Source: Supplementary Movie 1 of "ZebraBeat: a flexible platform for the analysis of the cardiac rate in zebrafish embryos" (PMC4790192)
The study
The authors develop an image-based method and software to measure heart rate in living transgenic zebrafish embryos, using either the changing area of a heart chamber or the changing blood cell signal in it, and apply it at different stages and after genetic or drug treatments.

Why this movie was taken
It introduces the transgenic line used in most of the study. It shows one living embryo, 96 hours post-fertilisation, of the double transgenic line Tg(kdrl:GFP)s843;Tg(gata1:DsRED)sd2, with no drug or gene knockdown stated. Green (GFP) marks endothelial and endocardial cells; red (DsRED) marks red blood cells. Single panel, the whole animal seen from the side, filmed with a Leica MZ16.5 fluorescence stereomicroscope, not the confocal used for heart rate measurements. No clock or scale bar is visible; frame interval and scale are not stated. Only about 37 of the 120 frames are distinct, so repeated frames do not mean that motion stopped.

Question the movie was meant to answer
What can be seen of the green and red labelled cells in a whole living embryo, and what, if anything, moves or changes, and where?

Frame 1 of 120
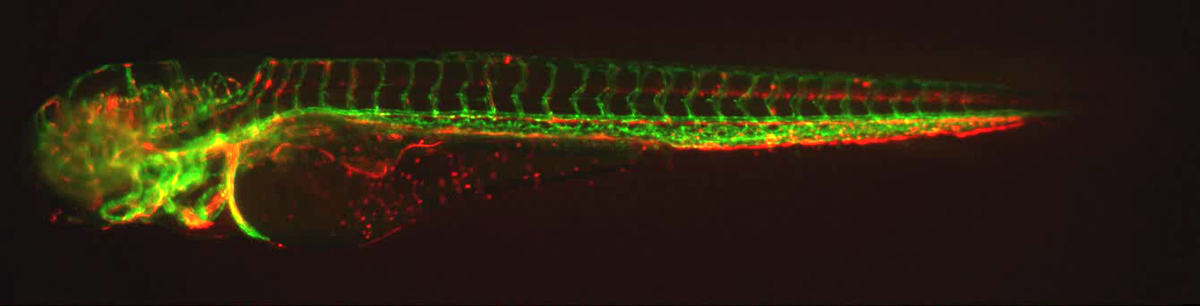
By 96 hours this embryo has a closed circulation, seen here through its lining and its cargo: kdrl:GFP marks the endothelium and the heart's endocardium, and gata1:DsRED marks the red cells. In zebrafish at this age, venous blood enters the atrium, passes to the ventricle and is pumped through the gill arches to the head and the dorsal aorta, returning through the cardinal veins. Each beat changes both chamber size and the amount of blood inside, the two signals the study uses to count heart rate; this movie asks what the line reveals in a whole, untreated animal.

The vascular network is patterned and carries blood. Regular intersegmental vessels link the axial vessels to the dorsal longitudinal vessel, and a few carry single red cells, consistent with narrow lumens. Red cells fill the ventral tail vein more continuously, and the common cardinal vein, curving along the front of the yolk, carries red cells within its GFP-positive wall. Just ahead of it, GFP-positive endocardium encloses two blood-filled compartments, probably the atrium beside the vein and the ventricle further ventral. The scattered red spots over the yolk lack clear vessel walls, so their identity is uncertain. One frame cannot show beating or flow.

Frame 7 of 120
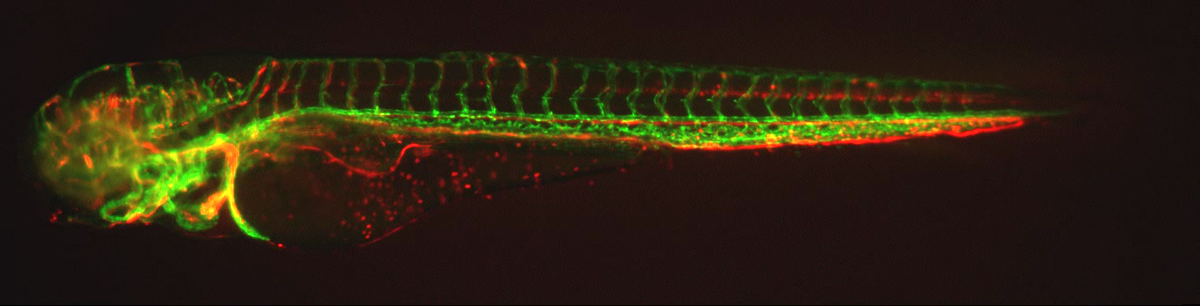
The heart is beating, and blood has shifted between its two chambers. At first the ventral chamber was packed with red cells and the chamber beside the common cardinal vein held only a narrow core. Now the ventral chamber keeps a small remnant of blood, while its neighbour is broad and full. This fits the end of ventricular ejection with the atrium refilled from the vein, and strengthens the earlier chamber assignment, since the ventral chamber adjoins a short GFP-positive stalk, probably the outflow tract, leading to the gill arches. The endocardium tells a different story in the same frame: the ventricle's GFP-positive pouch has widened and the atrium's wall has narrowed, as at the end of filling. A relaxed, wide ventricle cannot be the one just emptied, so the two markers were probably not captured at the same instant and each has to be read on its own.

Blood is also moving elsewhere: red cells have appeared in new places in the head and dorsal trunk vessels, and fill the yolk-surface vessel more evenly. The endothelial network keeps its layout. Most yolk spots stay put, so they are probably not freely circulating cells.

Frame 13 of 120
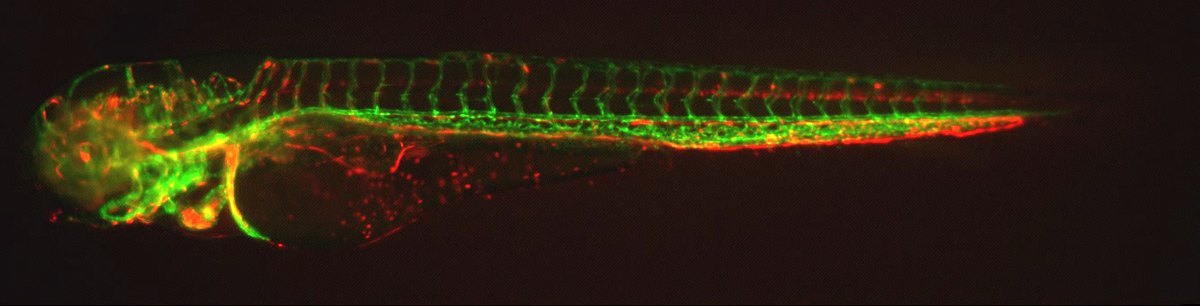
Blood has crossed into the ventricle, and the atrium is nearly emptied. Red cells pack the ventricle that held only a remnant before, while the atrial blood has shrunk to a pool beside the bright GFP spot between the chambers, with only a faint strand toward the common cardinal vein. This fits late atrial contraction driving blood through the atrioventricular canal, which probably lies at that spot. It is not the state seen at the start, when the ventricle was also full but the atrial blood formed a column joined to the vein. The endocardium again lags out of step: its ventricle stays wide, and the canal spot has moved slightly away from the vein. The shift arrives in one jump, so intervening beats cannot be excluded.

Red cells in the dorsal aorta and gill arch vessels have broken up into separate dashes and spots, as expected if arterial cells move slowly, and so blur less, while the ventricle fills. They have also changed position in the anterior intersegmental vessels, and the yolk-surface vessel has lost its continuous column. The tail vein remains filled, and the endothelial network and most yolk spots keep their positions, so the changes reflect moving blood, not vessel remodelling.

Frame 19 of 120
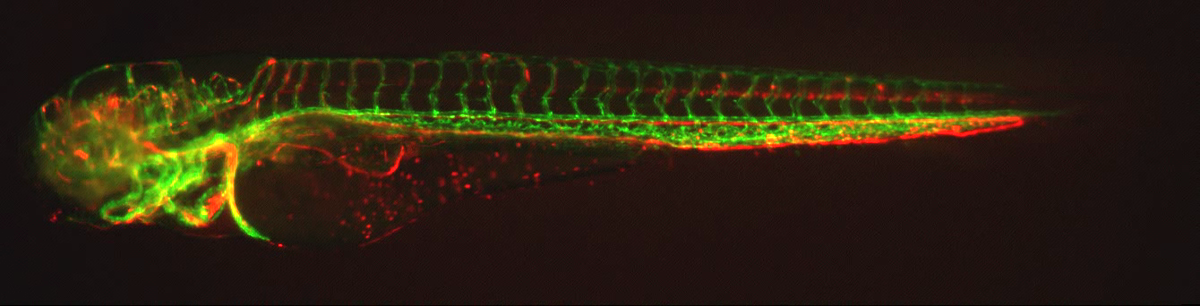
The ventricle is ejecting and the atrium is refilling, but the stroke is not yet complete. Red cells in the ventricle have shrunk to a strip along its ventral wall, clearly more than the remnant at frame 7, while a broad column again joins the atrium to the still-full common cardinal vein. A faint trail of red cells now leads from the ventricle through the short outflow stalk, and blood in the gill arch vessels has drawn out into smooth, continuous streaks where it was spotted before. Both are what ejection should do to the arteries. The GFP-positive endocardium shows a small ventricle, a wide atrium and a canal spot well away from the vein, so here both markers point to ventricular contraction, though not necessarily the same moment of it.

Over the dorsal yolk, red cells again trace a continuous loop, probably a subintestinal vessel. A compact red cell signal has also appeared at the front of the dorsal yolk, so some cells there may circulate. A red cell has reached the dorsal end of one mid-trunk intersegmental vessel. In contrast, several red signals in the hindbrain vessels hold their places, suggesting slow or lodged cells, or replacement by others at the same sites.

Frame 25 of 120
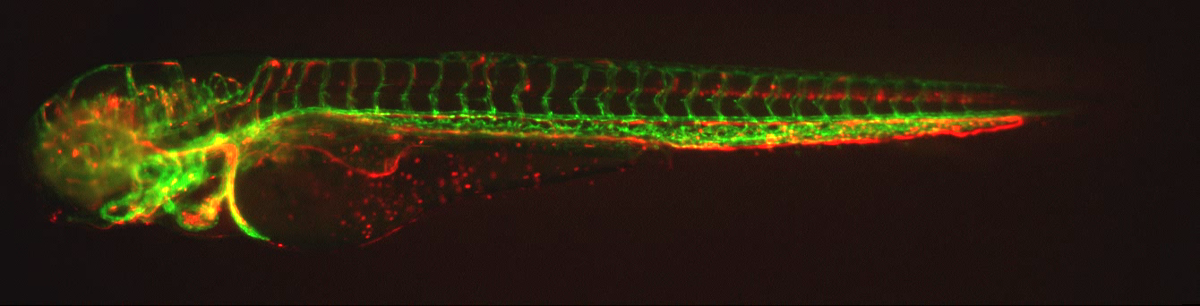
The ventricle is filling again from a still-broad atrium. Blood now lies in both chambers: the ventricle's thin strip has become a wider, uneven pool, while red cells still pack the atrium, and the two pools nearly touch across the canal. This best fits early ventricular filling, before or early in atrial contraction. In the gill arch vessels the smooth streaks have broken into separate spots, and a trail through the outflow stalk is no longer seen, as expected once ejection has stopped. The GFP-positive endocardium instead shows a wide ventricle, a narrow atrium and a canal spot carried back toward the vein, another mismatch showing that the markers record different moments of the beat.

A red cell now sits at the dorsal bend of the mid-trunk intersegmental vessel whose dorsal end was occupied before, so it may be entering that vessel from above. In the probable subintestinal vessel, the densest red cells now lie at the bottom of the loop instead of its posterior limb; the flow direction there cannot be inferred. The red signal at the front of the dorsal yolk lies in nearly the same place but has become dimmer and drawn out, so it is probably a slow cell or cells and not a fixed spot.

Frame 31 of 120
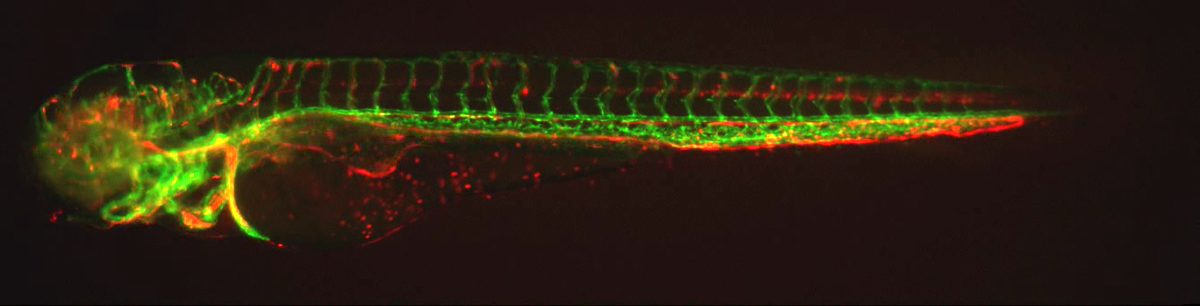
The heart is at the turn from filling to ejection, with the ventricle full and the atrium at its smallest blood content before refilling. Dense red cells fill the ventricle along its ventral wall, while the broad atrial mass of the previous image has shrunk to a slender column joined to the common cardinal vein. A column joined to the vein fits the first blood entering a relaxed atrium better than the last being squeezed out, and the gill arch vessels again carry longer streaks, so ejection has probably begun. Between the pools the endocardium forms a GFP-bright constriction, strengthening its identification as the atrioventricular canal.

The blood has returned almost exactly to its arrangement in the first image, yet the GFP-positive ventricle is clearly wider than it was then and the canal lies closer to the vein. One blood state therefore occurs with two endocardial states, confirming that the markers are not simultaneous.

The red cell in the mid-trunk intersegmental vessel has moved a short way ventrally. The signal at the front of the dorsal yolk has shifted forward, so it is not fixed. In the probable subintestinal vessel the posterior limb has lost much of its blood. Eye vessels show red cells in new positions, and the endothelial layout is unchanged.

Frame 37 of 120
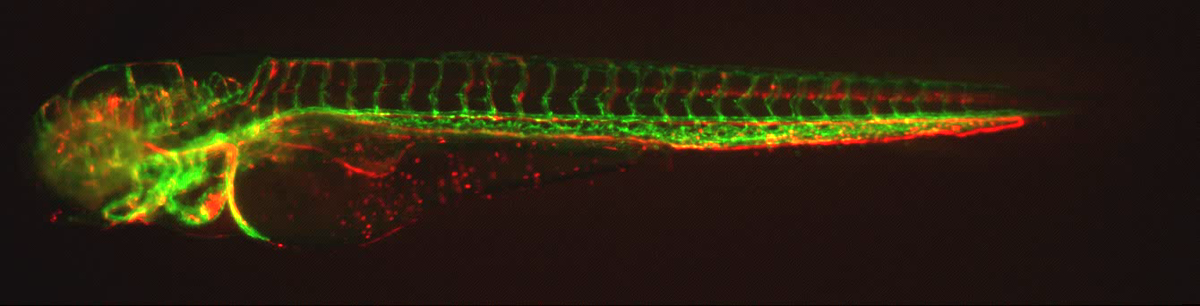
The heart is near the end of ventricular ejection, with the atrium at or close to its fullest. Red cells pack a broad, rounded atrium beside the common cardinal vein, while the ventricle's dense blood has gone, leaving a small remnant, as at frame 7. The endocardium agrees this time: the GFP-positive ventricle is small and thick-looking, the atrium is wide, and the canal spot has moved away from the vein toward the ventricle. At frame 7 the same blood state came with a wide ventricle, so the agreement is by chance of timing. Late diastole does not fit so empty a ventricle. The common cardinal vein remains filled, so venous return still supplies the atrium.

The red cell in the mid-trunk intersegmental vessel has moved farther ventrally and is now about a third of the way down. A cell travelling from the dorsal side toward the axial vessels marks this as a probable intersegmental vein; trunk vessels of this kind are known to divide about equally between arteries and veins (PMC6737902). In the probable subintestinal vessel, the dense segment has extended along the anterior limb. The endothelial layout and most yolk spots are unchanged.

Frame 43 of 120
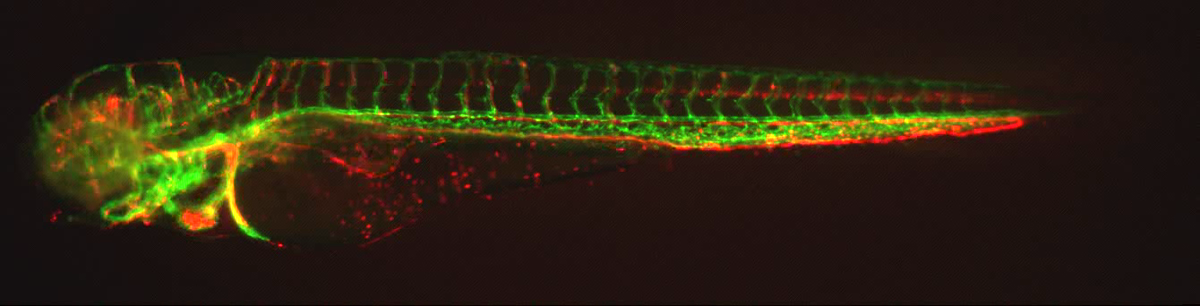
Atrial contraction has filled the ventricle again. Dense red cells distend the ventricle, and the atrial blood has shrunk to a residual pool against the canal, detached from the common cardinal vein, much as at frame 13. The GFP-positive atrium is also a narrow band and the ventricle wide, so both markers here lie near the end of atrial contraction, although the single jump hides the transfer and any intervening beats.

The bright spot at the probable atrioventricular canal now lies clearly closer to the common cardinal vein. In the GFP signal alone, the spot has so far come toward the vein whenever the ventricle is wide and moved away whenever it is small. The junction is therefore probably carried toward the atrium as the ventricle expands, and pulled back when the ventricle contracts, which would also help stretch the atrium open for refilling.

The red cell in the mid-trunk intersegmental vessel continues ventrally. The signal at the front of the dorsal yolk has gone, confirming that it belonged to moving blood. In the aorta, red cells again form separate dashes, as at frame 13, and the probable subintestinal loop is patchier. The trunk's endothelial layout and most yolk spots remain unchanged.

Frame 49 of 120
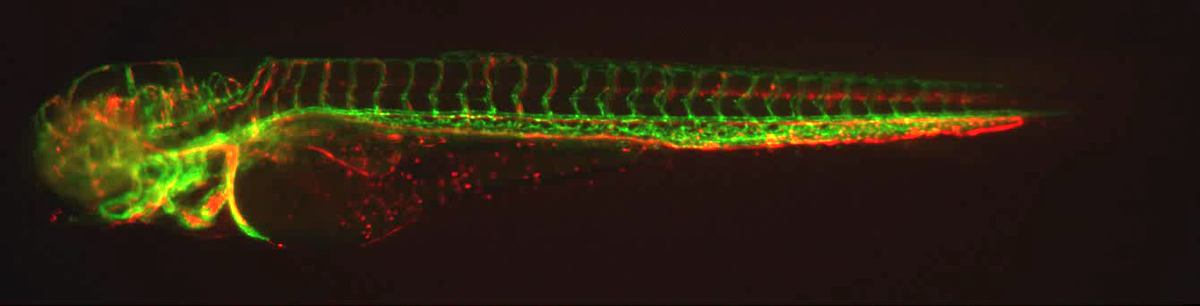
The ventricle has gone from full to partly emptied while the atrium refills, which best fits ejection in progress. A dense column of red cells again joins the atrium to the common cardinal vein, while the ventricle's blood has shrunk from a rounded mass to a wedge along its ventral wall. This repeats the blood state of frame 19, with more ventricular emptying than at frame 31, though the single jump could hide whole beats.

The arteries support ejection: a faint trail of red cells again leaves the ventricle through the outflow stalk, and the gill arch vessels carry smooth, continuous streaks where they were spotted before. In the GFP signal the ventricle has become smaller and the bright canal spot has moved well away from the vein, as expected if the junction is pulled back when the ventricle contracts.

The red cell in the mid-trunk intersegmental vessel has moved on toward the axial vessels. Red cells now form a continuous streak along the anterior limb of the probable subintestinal vessel, while the rest of the loop is fainter. The endothelial network is unchanged.

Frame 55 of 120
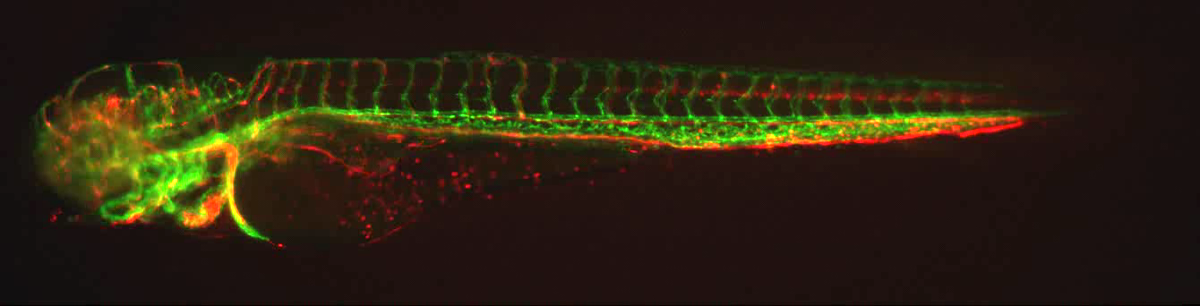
The heart holds blood in both chambers, as at frame 25. The atrium is broad and packed beside the common cardinal vein, while the ventricle's ventral wedge has given way to a wider, rounded pool. The gap at the probable atrioventricular canal has largely closed, and the two pools nearly touch. This best fits ventricular filling, with blood crossing an open canal before or early in atrial contraction, because the ventricle contains more blood than during the preceding ejection state and the trail through the outflow stalk is weak or absent. The GFP-positive ventricle is small, so the mixed look of the ventricular pool comes at least partly from overlaying a contracted endocardium on blood captured at another moment. Flow through the valve is not resolved.

Red signal in the gill arch vessels has broken from smooth streaks into spots, as expected when arterial flow slackens. The red cell in the mid-trunk intersegmental vessel has reached its ventral end. At the head-trunk junction, a red cell signal lies slightly farther toward the trunk along the same vessel, either a slow cell or a replacement. In the probable subintestinal vessel, red cells now mark a more dorsal limb. The endothelial layout is unchanged.

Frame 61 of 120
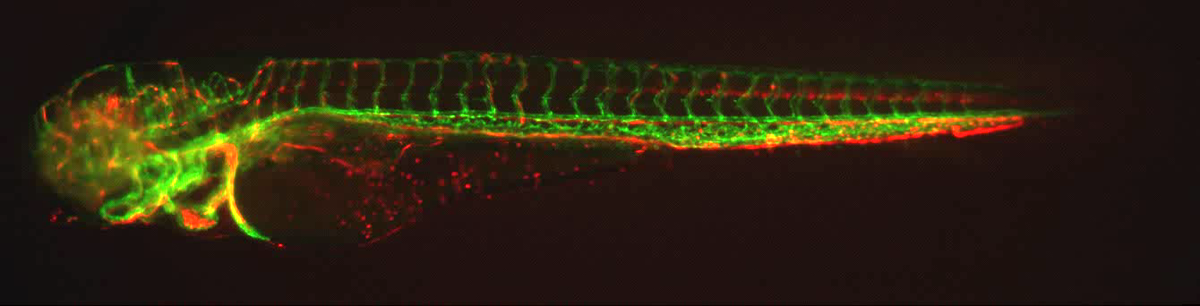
The ventricle is full and ejection is probably just beginning, while the atrium starts to refill. Dense red cells fill the ventricle, and the broad atrial mass has shrunk to a slender column joined to the common cardinal vein, the same blood state as at frames 1 and 31. Smooth streaks have returned in the gill arch vessels, with a trail of red cells through the outflow stalk, which places this image after atrial contraction and at the start of the ventricle's stroke. The order, from both chambers filled to ventricle full, supports ventricular filling at frame 55, although a jump could hide a beat. The GFP-positive ventricle is wide and the atrium narrow, with the canal spot near the vein, so the endocardium too is close to the end of filling.

In the anterior intersegmental vessels, several elongated red cell streaks have given way to compact spots even though the arch arteries carry streaks, so spot shape in these small vessels does not simply follow the beat. The red cell followed down the mid-trunk intersegmental vessel has arrived at the axial vessels. Red cells have also redistributed along the probable subintestinal vessel, within an unchanged endothelial layout.

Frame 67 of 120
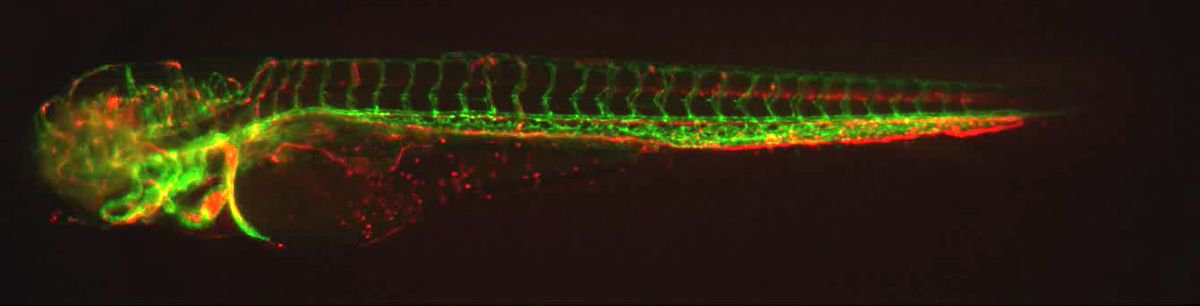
The heart has moved from a full ventricle to late ventricular ejection, with the atrium broadly refilled. The atrium, a slender column at frame 61, is again a rounded mass of red cells beside the common cardinal vein. The ventricle keeps only a small pool on its inner side near the canal, and the trail through the outflow stalk has faded while streaks persist in the gill arch vessels, as expected when the last ejected blood is still running through them. The GFP-positive ventricle has become smaller and its canal spot has moved away from the vein, as expected if ventricular contraction pulls the junction ventrally and helps the atrium refill. Both changes arrive in one jump, so missed beats remain possible.

The red cell that came down the mid-trunk intersegmental vessel has left it and now lies at the level of the axial vein, so this vessel drains from dorsal to ventral and is an intersegmental vein. Another red cell has reached the dorsal end of an anterior intersegmental vessel. In the probable subintestinal vessel, red cells have left the bottom of the loop and now mark parts of both limbs. The endothelial layout is unchanged.

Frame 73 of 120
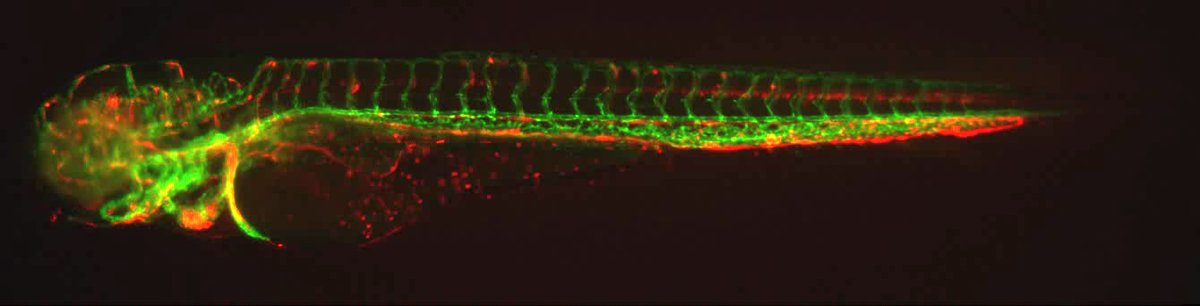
The heart has moved from late ventricular ejection into late ventricular filling, with atrial emptying well advanced but incomplete. Dense red cells now distend the ventricle, which held only a small pool before. A small second pool lies just across the bright spot at the probable atrioventricular canal, while only a faint strand of blood reaches the venous end of the atrium beside the still-full common cardinal vein. If that pool is the last atrial blood, contraction has squeezed it toward the canal, fitting the inflow-to-canal wave reported in zebrafish hearts at younger stages (PMC3751826). The wave itself is not seen, and missed beats remain possible. The GFP-positive atrium is wide and the canal spot far from the vein, so the endocardium was captured at another point in the beat and says nothing against this reading.

Red cells in the aorta and gill arch vessels have again broken into dashes and spots, as expected between ejections. The red cell that had reached the dorsal end of an anterior intersegmental vessel has entered it as a compact signal. The anterior limb of the probable subintestinal vessel now carries a fainter, more broken column.

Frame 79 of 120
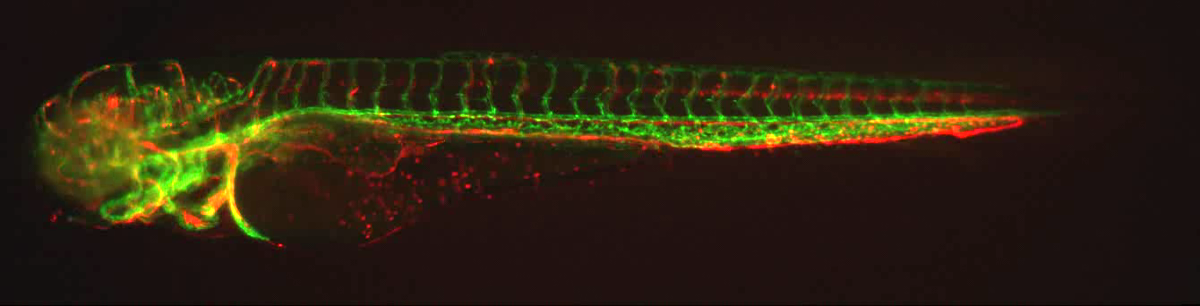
The ventricle is ejecting while the atrium refills. A broad column of red cells again joins the common cardinal vein to the probable atrioventricular canal, and the ventricle's packed blood has shrunk to a wedge. This is the blood state of frames 19 and 49. Red cells in the curved gill arch vessels have drawn out from spots into smooth, continuous streaks, and those in the aorta from dashes into a more even column, as expected if blood is leaving through the outflow tract, though a missed beat remains possible.

The GFP-positive ventricle is wide, its atrium narrow, and the canal spot has moved back toward the vein. This keeps to the rule seen in the endocardium so far, that the junction sits nearer the vein when the ventricle is wide; it only seems to clash with ejection because the blood was captured at a different moment.

The red cell in the anterior intersegmental vessel has moved ventrally and looks longer, so this vessel, too, probably drains toward the axial vein. Along the probable subintestinal vessel, red cells have left the anterior limb and now mark a more caudal segment.

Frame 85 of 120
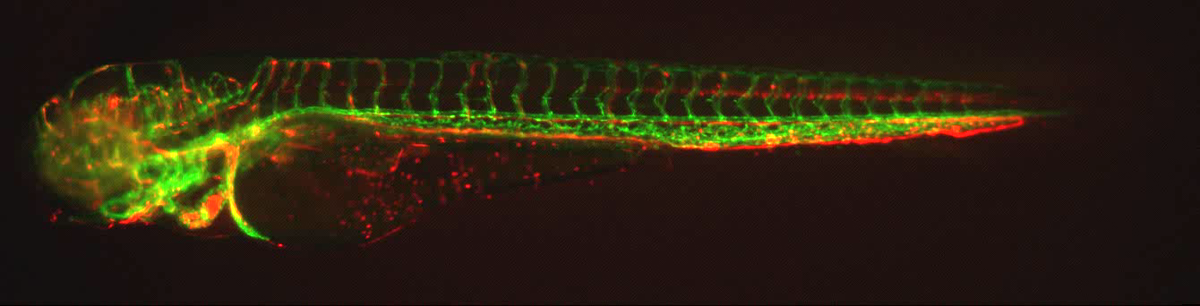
The ventricle is filling from a full atrium, with substantial blood in both chambers, as at frames 25 and 55. The atrium has filled from a column into a dense, rounded mass of red cells beside the still-full common cardinal vein. The ventricle's wedge has become a broader pool, with only a narrow gap between the two. Late ejection is now unlikely: the blood has run through the same five arrangements three times, and put in one beat they order naturally as full ventricle, wedge, remnant, both chambers filled, then full ventricle with the last atrial blood at the canal. That order fits if each new image catches the heart about two fifths of a beat later, plus an unknown number of whole beats. The GFP-positive ventricle is small, so the mixed look of the ventricular pool is partly an overlay of different moments.

Red cells in the gill arch vessels and aorta have again broken into spots and dashes, as expected between ejections. The red cell in the anterior intersegmental vessel has moved farther ventrally. In the probable subintestinal vessel, red cells mark separate segments at the bottom and in the posterior limb. The endothelial layout is unchanged.

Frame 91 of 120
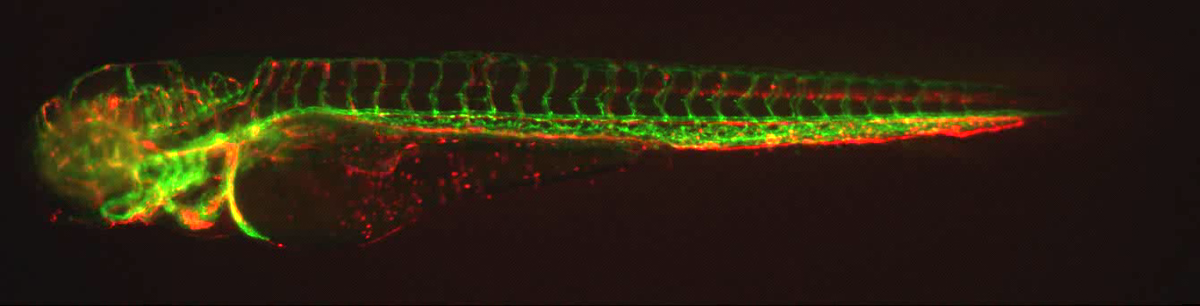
The ventricle is full again, and the atrium is beginning to refill as ejection starts. The dense atrial mass is now a thin, patchy column running obliquely from the still-full common cardinal vein, while the ventricle's pool has become dense red cells extending along its ventral wall, the blood state of frames 1, 31 and 61. A column joined to the vein suggests first refilling more than late atrial emptying, when the remaining blood lay against the canal. The outflow stalk carries a distinct trail of red cells and the curved gill arch vessels are drawn into streaks, which also favours early ejection. Whole beats could still be missing between images.

The GFP-positive ventricle has a diffuse outline and the canal spot lies far from the vein, so the endocardium was caught at another, probably fast-moving, moment.

Beside the hindbrain, a red streak has moved around a vessel bend, suggesting passing cells. The red cell in the anterior intersegmental vessel is now close to its ventral end. The endothelial layout is unchanged.

